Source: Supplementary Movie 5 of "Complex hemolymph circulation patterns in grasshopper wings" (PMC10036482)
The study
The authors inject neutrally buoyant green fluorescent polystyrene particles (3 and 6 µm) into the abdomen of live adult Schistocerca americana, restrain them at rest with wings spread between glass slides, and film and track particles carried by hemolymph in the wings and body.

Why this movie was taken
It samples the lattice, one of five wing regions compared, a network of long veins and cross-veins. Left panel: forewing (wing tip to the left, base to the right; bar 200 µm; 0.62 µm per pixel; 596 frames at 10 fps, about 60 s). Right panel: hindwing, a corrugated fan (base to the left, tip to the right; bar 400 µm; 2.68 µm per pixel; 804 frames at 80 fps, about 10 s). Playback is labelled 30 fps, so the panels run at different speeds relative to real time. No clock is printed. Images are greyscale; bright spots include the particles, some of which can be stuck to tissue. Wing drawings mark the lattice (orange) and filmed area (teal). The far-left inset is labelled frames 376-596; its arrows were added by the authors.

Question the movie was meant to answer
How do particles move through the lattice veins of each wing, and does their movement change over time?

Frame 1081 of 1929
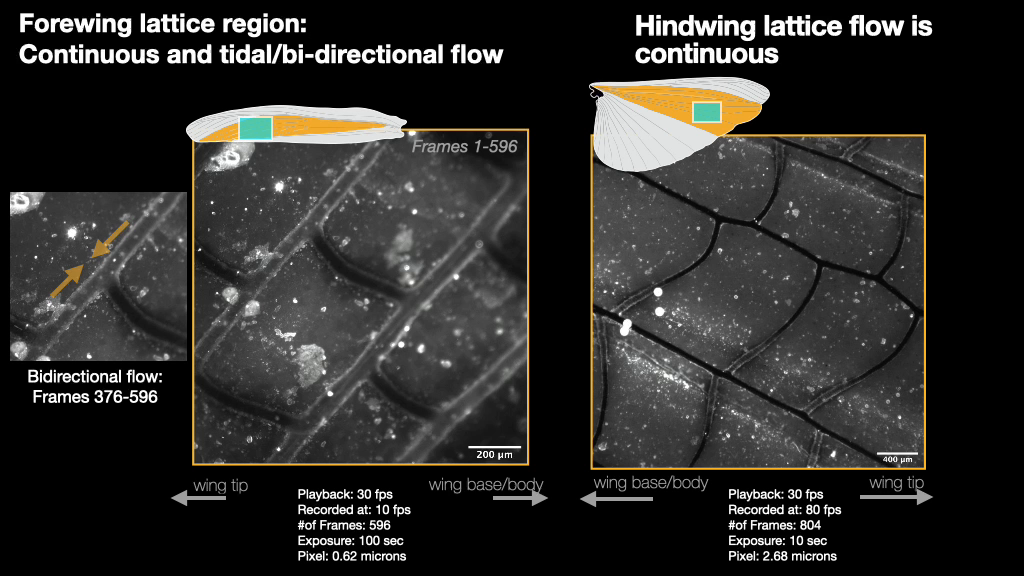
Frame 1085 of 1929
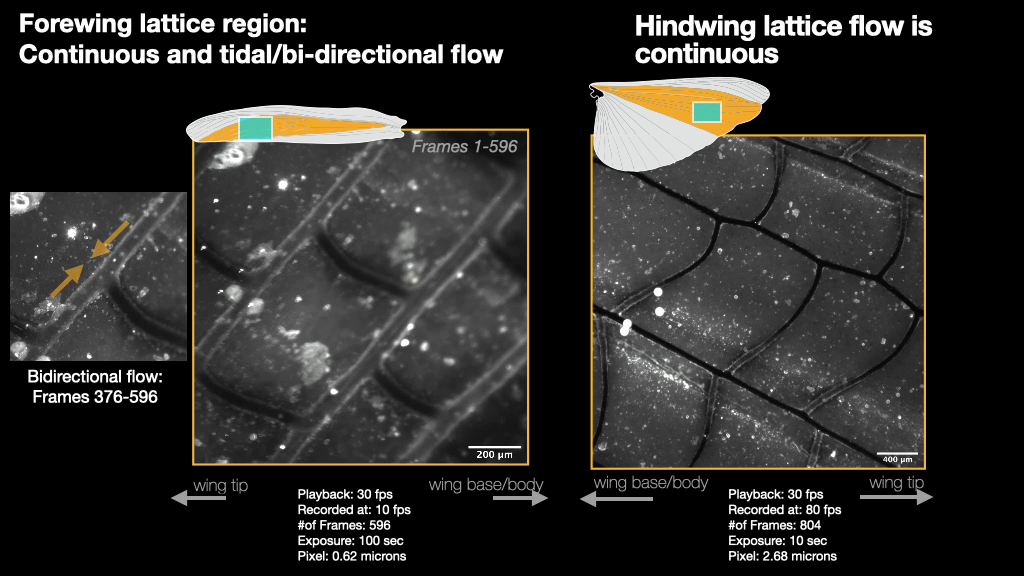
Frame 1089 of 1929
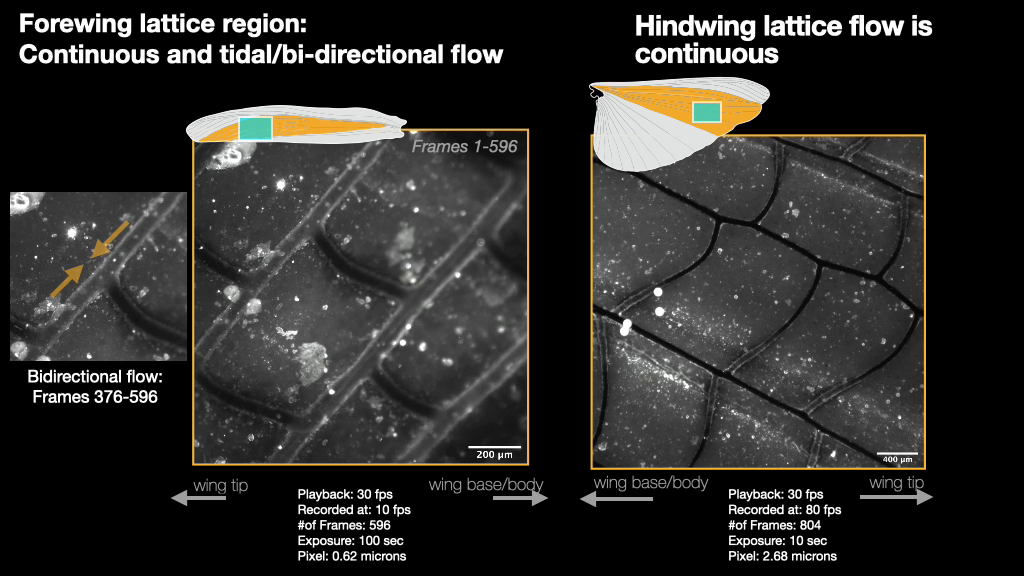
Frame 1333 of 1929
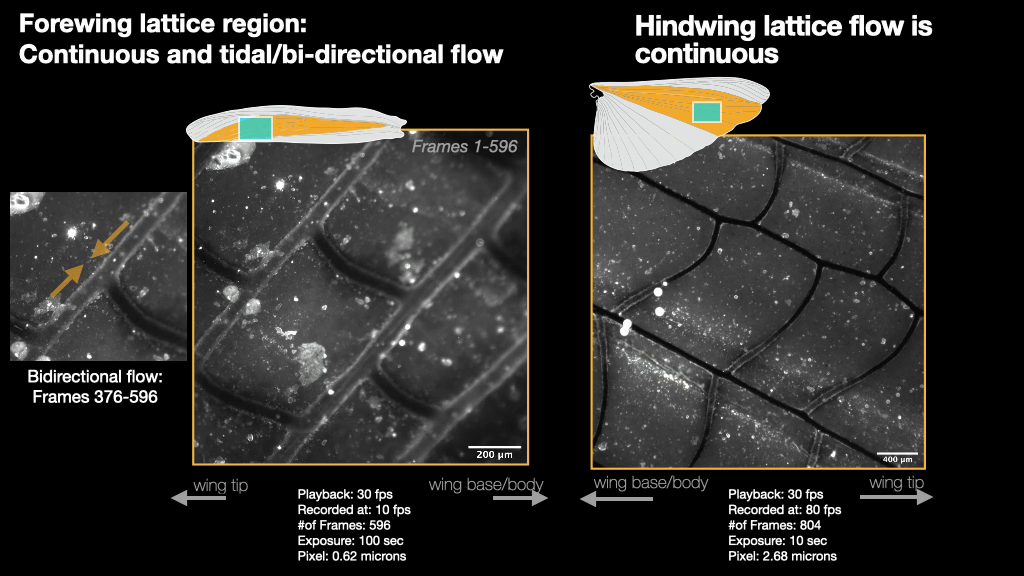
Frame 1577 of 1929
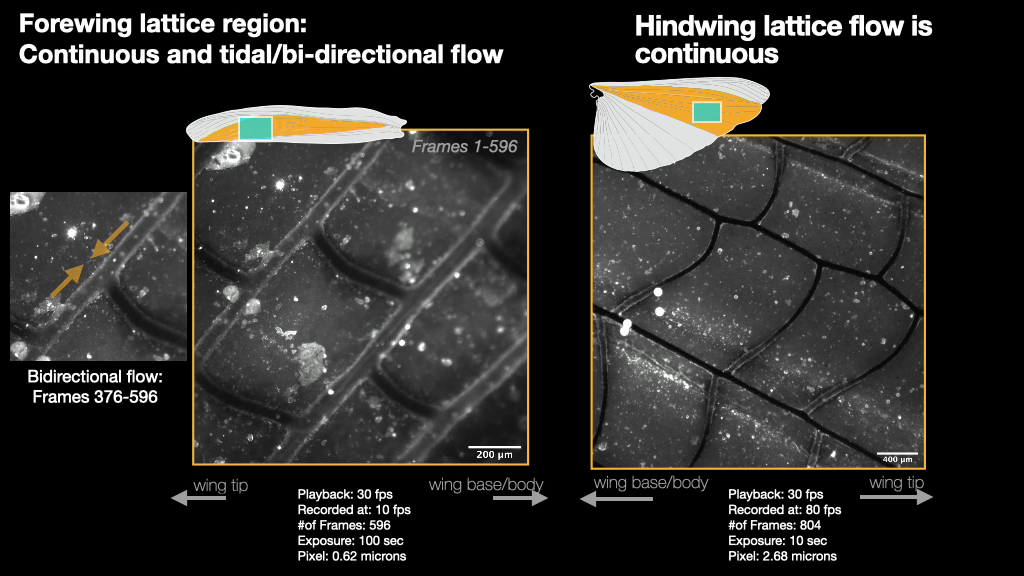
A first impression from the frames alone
One long vein becomes tidal while its neighbour keeps draining toward the body. Seen: base-side flow in the first long vein turns baseward near frame 1317, tipward near 1390 and baseward again near 1480. Two particles shift together, so the hemolymph itself reverses. The tracked middle-vein particle keeps going baseward over the overlapping part of this period. Inference: the two veins, although joined by a cross-vein, do not share one oscillating pressure. The tide may come from a local compliant volume such as a trachea, or from the vein sitting close to a pressure balance point. The paper's label covers bidirectional flow, but the decoupling of adjacent veins is the less explained part.

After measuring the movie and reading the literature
Insect wing blood reverses beside a wing-vein junction
In one resting grasshopper forewing, blood in a short stretch of one long vein reverses direction, as the authors already reported, while one bead in the neighbouring vein never reverses but changes speed; this single event cannot show whether the two veins are independent or linked.

Limits first. This is one animal, one field and one main reversal, followed by two beads in the first vein, one in the middle vein and faint ones in its base-side arm. The decisive measurement, flow in the joining cross-vein during the reversal, cannot be made because no bead was there. A correlation of the two veins' velocities came out no better than chance (r = -0.27, 39% of circular shifts as low).

What is seen: the forewing panel plays between about file frames 929 and 1525 at 0.1 s per frame. In the first vein's base-side arm beads go tipward until 1317, baseward at 47-90 um/s until about 1373, pause, go tipward at about 1413-1445, rest, and turn baseward near 1490. Two beads shift together and drift is at most 0.05 px, so the hemolymph reverses. The authors already report this: their 'Bidirectional flow' inset replays the same beads and their description says directions meet and then reverse.

The neighbour's bead never reverses, but it is not steady: 31, then 11-13, 29 and 54 um/s. It leaves by the next cross-vein at about 1405-1430, so it is not shown draining to the body, and its overlap with the tide is about one phase. Its slowing starts with the first vein's baseward turn, which favours a link; its recovery while the first vein still ran baseward does not. It is also an off-axis bead that started nearly still, so wall drag is a real alternative. The middle vein's own base arm also changes direction, opposite to the first vein's in four of five episodes and the same in one. In a weak earlier baseward creep, cross-vein beads kept about 104 um/s.

So neither decoupling nor coupling is demonstrated. The reading I prefer, by inference, is that base-side arms meet converging junctions near pressure balance and flip easily, while the cross-vein-fed segment keeps its direction. Early beads show that convergence directly, and in the event one tip-derived bead entered the base arm instead of the cross-vein. A steady circuit model of fly wings shows cross-veins reversing neighbouring segments. Cause, tracheal movement and body pumping are untested.

Elsewhere, seven of seven tracks in the forewing tip and three of three hindwing paths do not reverse; the hindwing clip is too short to exclude it. Figures 2-5 contain regional averages, maps and a sparse-flow trace that changes sign, but no vein-by-vein timing. The reversal is in the source paper; what remains is a small, unproven timing detail.

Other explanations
1. V1 and V2 driven independently (separate drive or tracheal/local compliance at V1): about 20%. For: V2's bead never reverses and velocities do not correlate beyond chance. Against: V2's bead slows as V1 turns and V2's base arm also reverses. Tracheal width not measured.
2. V2 speed changes are bead-wall drag or local geometry, unrelated to V1: about 20%. For: bead starts almost stationary and stays 3-6 px off-axis; it never matches the 57-88 um/s of other beads. Against: it slows and speeds up again; one other bead crossed the same stretch at 79 um/s, but from only 3-4 positions.
3. Eddy, focus or stage artefact for the V1 reversal: about 3%. Twitch/defocus at 1081-1089 precedes the event; drift <=0.05 px during it, and beads travel about 300 um along the vein.
A slow whole-wing or body pressure change acting through the network could underlie the best reading; no body signal was recorded.

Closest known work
Nearest: PMC10036482 (opened; source): same reversal and the same statement about junctions. Left as new: only the side-by-side timing of two veins, from one V2 bead and faint base-arm beads, not statistically supported.
PMC10986936 (passages opened): circuit model of a fruit-fly wing; adding the posterior cross-vein reverses flow in segments of neighbouring veins. Same network principle; steady, no reversal in time, different insect.
PMC9270315 (passages opened): microvascular model in which a redundant connecting vessel carries flow either way and can oscillate; driven by haematocrit rheology, not shown here.
PMC8444497, PMC11352024, PMC11757897: abstracts only (tidal flow and Murray's law in Lepidoptera; extra cross-vein in Hawaiian flies; redundant vessels and multiple equilibria).

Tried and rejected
Correlation of V1 and V2 velocities: r = -0.27, 39% of circular shifts as low; stronger values at nonzero lags (-0.55 at 1.6-2.0 s, +0.63 at -2.4 s) were scanned and are not used as evidence. Cross-vein diversion in the weak earlier V1 creep: not seen. 'Tip inflow unchanged': withdrawn. Regular rhythm: two baseward onsets about 17 s apart, so no period claimed. Drift, focus, frozen or looped frames: do not touch the event. A check linking was fragmentary; a check used.

